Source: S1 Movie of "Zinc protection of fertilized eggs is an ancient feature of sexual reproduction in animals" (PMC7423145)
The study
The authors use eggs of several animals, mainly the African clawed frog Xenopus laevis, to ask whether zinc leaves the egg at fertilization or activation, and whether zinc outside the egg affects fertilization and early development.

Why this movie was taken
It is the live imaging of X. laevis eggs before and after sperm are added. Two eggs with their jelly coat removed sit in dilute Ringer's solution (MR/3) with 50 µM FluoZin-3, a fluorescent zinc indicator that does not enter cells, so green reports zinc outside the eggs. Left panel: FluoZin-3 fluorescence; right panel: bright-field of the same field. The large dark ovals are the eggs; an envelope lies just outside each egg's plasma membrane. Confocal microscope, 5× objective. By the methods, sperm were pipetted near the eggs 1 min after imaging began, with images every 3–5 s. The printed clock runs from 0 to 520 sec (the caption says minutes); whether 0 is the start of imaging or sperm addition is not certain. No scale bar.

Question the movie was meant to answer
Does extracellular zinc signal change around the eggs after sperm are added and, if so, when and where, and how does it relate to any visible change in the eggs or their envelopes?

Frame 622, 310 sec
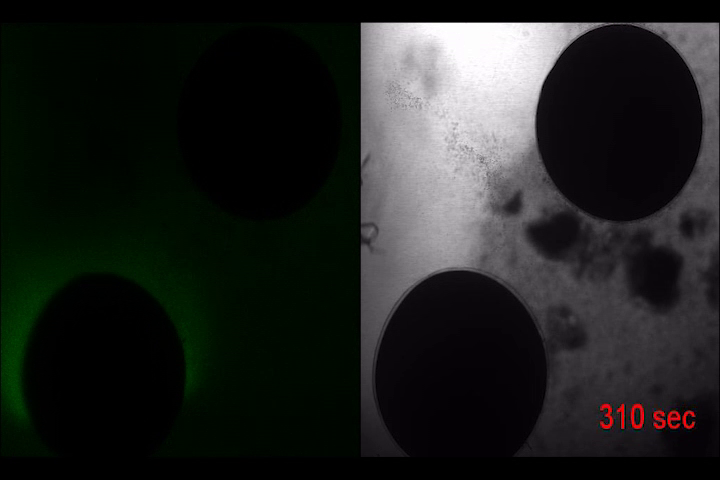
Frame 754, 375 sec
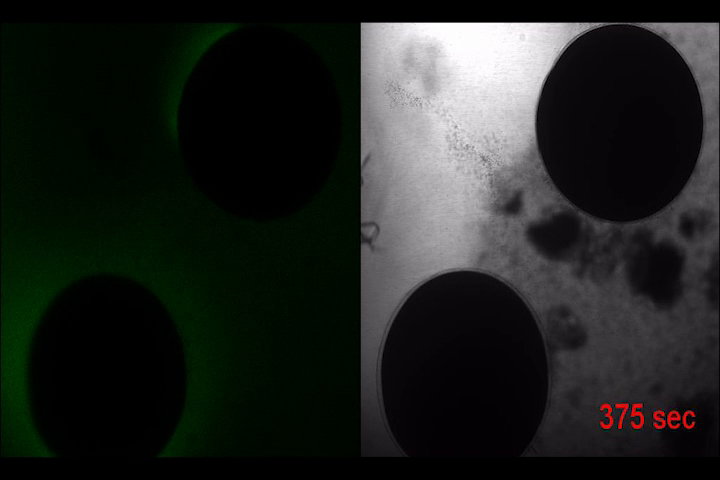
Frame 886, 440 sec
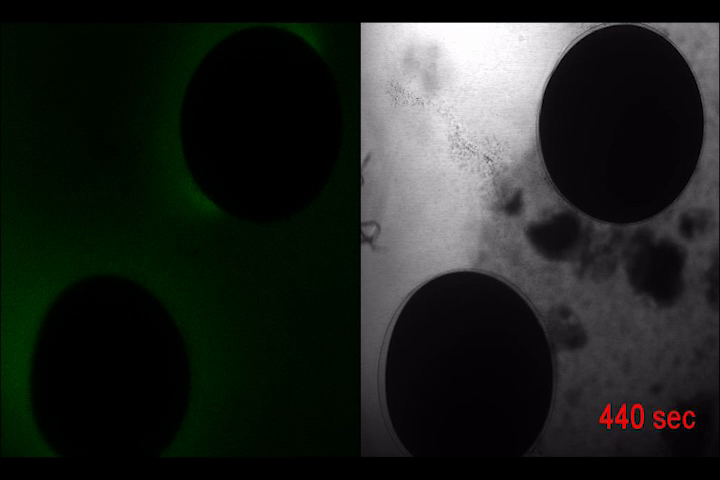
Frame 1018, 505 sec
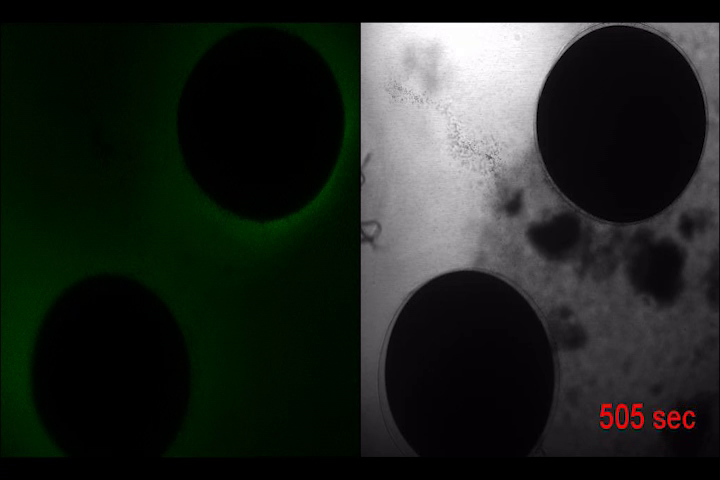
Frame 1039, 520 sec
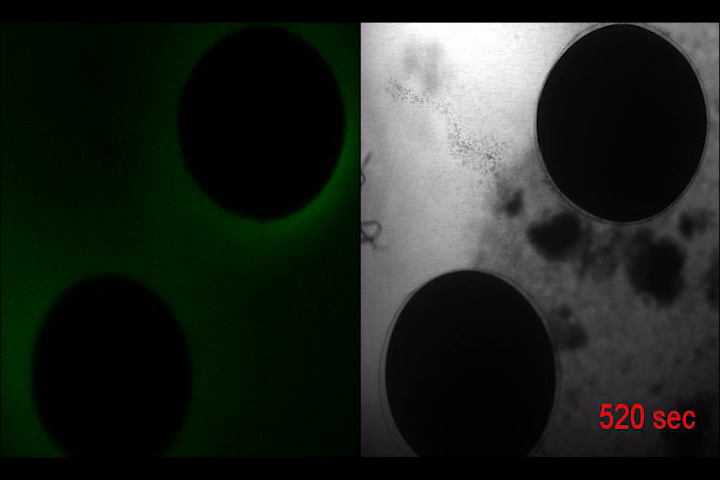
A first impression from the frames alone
The last fifth or so of the upper egg's circumference releases zinc almost together instead of by two fronts meeting. Seen: at 475-490 sec FluoZin-3 marks two separate fronts on the upper egg; by 505 sec the whole intervening arc is bright. My notes put this closure at about 10 s, against about 40 s for fronts at the earlier 11 µm/s (assuming a 1.4 mm egg). Known: frog fertilization calcium waves are reported at about 10 µm/s, and exocytosis follows calcium. Inference: the trigger may also cross the cytoplasm and strike the far cortex over a broad area. Alternatively, cortex above or below the section led the way, or the far cortex was more excitable. If it is cytoplasmic crossing, extracellular zinc would be a readout of how calcium travels inside an opaque egg.

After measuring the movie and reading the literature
One egg's far side releases zinc together
In the one fertilized frog egg whose far side could be seen, zinc release spread round the rim as two steady fronts, but the last fifth or so of the rim, opposite the start, switched on almost together about 40 seconds before the fronts should have met; why it did so is untested.

The tests that would settle the cause, a calcium signal, a z-stack and more whole-rim fertilized eggs, are not available here. What follows is a confirmed observation in one egg, 1 of 1 whose far side is visible, with an untested mechanism.

When a frog egg is fertilized, release of zinc spreads from one place, and in section two fronts should run round the rim and meet on the far side. In the upper egg of S1 Movie they do not. A FluoZin-3 kymograph of the perimeter shows a sharp start at about 335 s, two nearly straight fronts, then a horizontal line: the last 66 degrees, 18% of the perimeter, reaches half rise between 491 and 500 s. At their late speeds of 0.91 and 0.78 degrees per second the fronts would have met at about 537 s, so the middle of the arc leads by about 42 s. Light is brightest near the surface and rises in all sectors of the gap at once, so this is local release, not zinc drifting from the fronts. Bright-field edge movement there is broad and similarly timed, but weak.

A wave crossing the cytoplasm at about three-quarters of the rim speed by the shorter chord fits the far sector with an error of 2.7 s; that ratio was fitted. Simple flattened-egg or fast-pole surface routes give 3.8 s or more, and freer ones are not excluded. A constant arrival time fits best of all, 1.6 s, as a flat or concave internal front would give, or a second start near an unseen pole. I put the cytoplasmic route at about 50%.

Several results do not help it. The right-hand front stays straight to about 155 degrees, later than the chord predicts, and the lower egg's visible front to about 150, with its far side out of frame. One ionomycin egg closes as a sharp V, which shows the analysis does not create plateaus, though it had several starts. In the paper's Fig 1B, another fertilized egg, the two traces nearest the far side are 35-40 s apart by eye, as ordinary surface spread would give, though ROI placement leaves this ambiguous. TPEN and zebrafish movies offer no test.

The paper reports one zinc wave, durations and the 105 s delay between eggs, and no front geometry. The ~10 um/s calcium wave is established. That it crosses the egg interior is from memory an older result I could not open. Left as new is the far-side closure itself, in one egg.

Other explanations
(1) Out-of-plane surface route (flattened egg, or faster polar cortex, the front coming over a pole and meeting the section edge-on): ~27%. FOR: only one section was imaged. AGAINST: far-sector rms 3.8-4.4 s for height/width 0.55-0.65, 4.7-6.1 s for a pole 1.3-1.5x faster, 4.1-4.4 s for combinations, and strong flattening is needed. Only simple forms were tried; a freer model could fit. (2) Second start near a pole (second sperm or spontaneous): ~13%. FOR: the rim is equidistant from a pole, so arrival is flat, which is the shape that fits best; several starts occur with ionomycin. AGAINST: needs coincidence in place and time; none seen, though the section could not show it. (3) More excitable far cortex: ~7%; untested. (4) Artefact (diffusion, compression, splice): ~3%; signal rises at the surface over 3-4 successive images. (5) Start slightly off the section with uniform speed: rejected; fit 4.6 s with impossible parameters.

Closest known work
Nearest opened: PMC7423145 (passages and figures): same movie, one zinc wave in 16 of 20 eggs; left as new is only the near-simultaneous closure of the far arc in one egg. PMC13669407 (opened, passages): later X. laevis zinc paper, 'single, coordinated wave'; no geometry in the passages returned. PMC4227238 (opened, passages): review, one calcium wave from the sperm entry point at ~10 um/s; no simultaneous far-cap exocytosis in the passages returned. Lead from memory, NOT verified: Fontanilla and Nuccitelli 1998 imaged the calcium wave crossing the Xenopus egg interior, as I recall slower in the centre than in the cortex; a guessed id was not in the open collection. If right, crossing is known and only its far-cap secretion signature would be new. Eight searches returned no title or opening on near-simultaneous antipodal exocytosis in frog eggs.

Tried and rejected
Surface fronts only: rms 7.9 s. Pure chord wave: 8.0 s. Single out-of-plane start: 4.6 s, non-physical. Flattened-egg and fast-pole geodesics: worse than chord, not excluded. Chord itself is beaten by a constant arrival time. Lower egg: far arc hidden. S2: several start sites. S3 bright-field timing: too noisy. The first kymograph used an off-centre polar origin; angles were recomputed on a fitted ellipse rescaled to a circle, because the panels look vertically stretched.

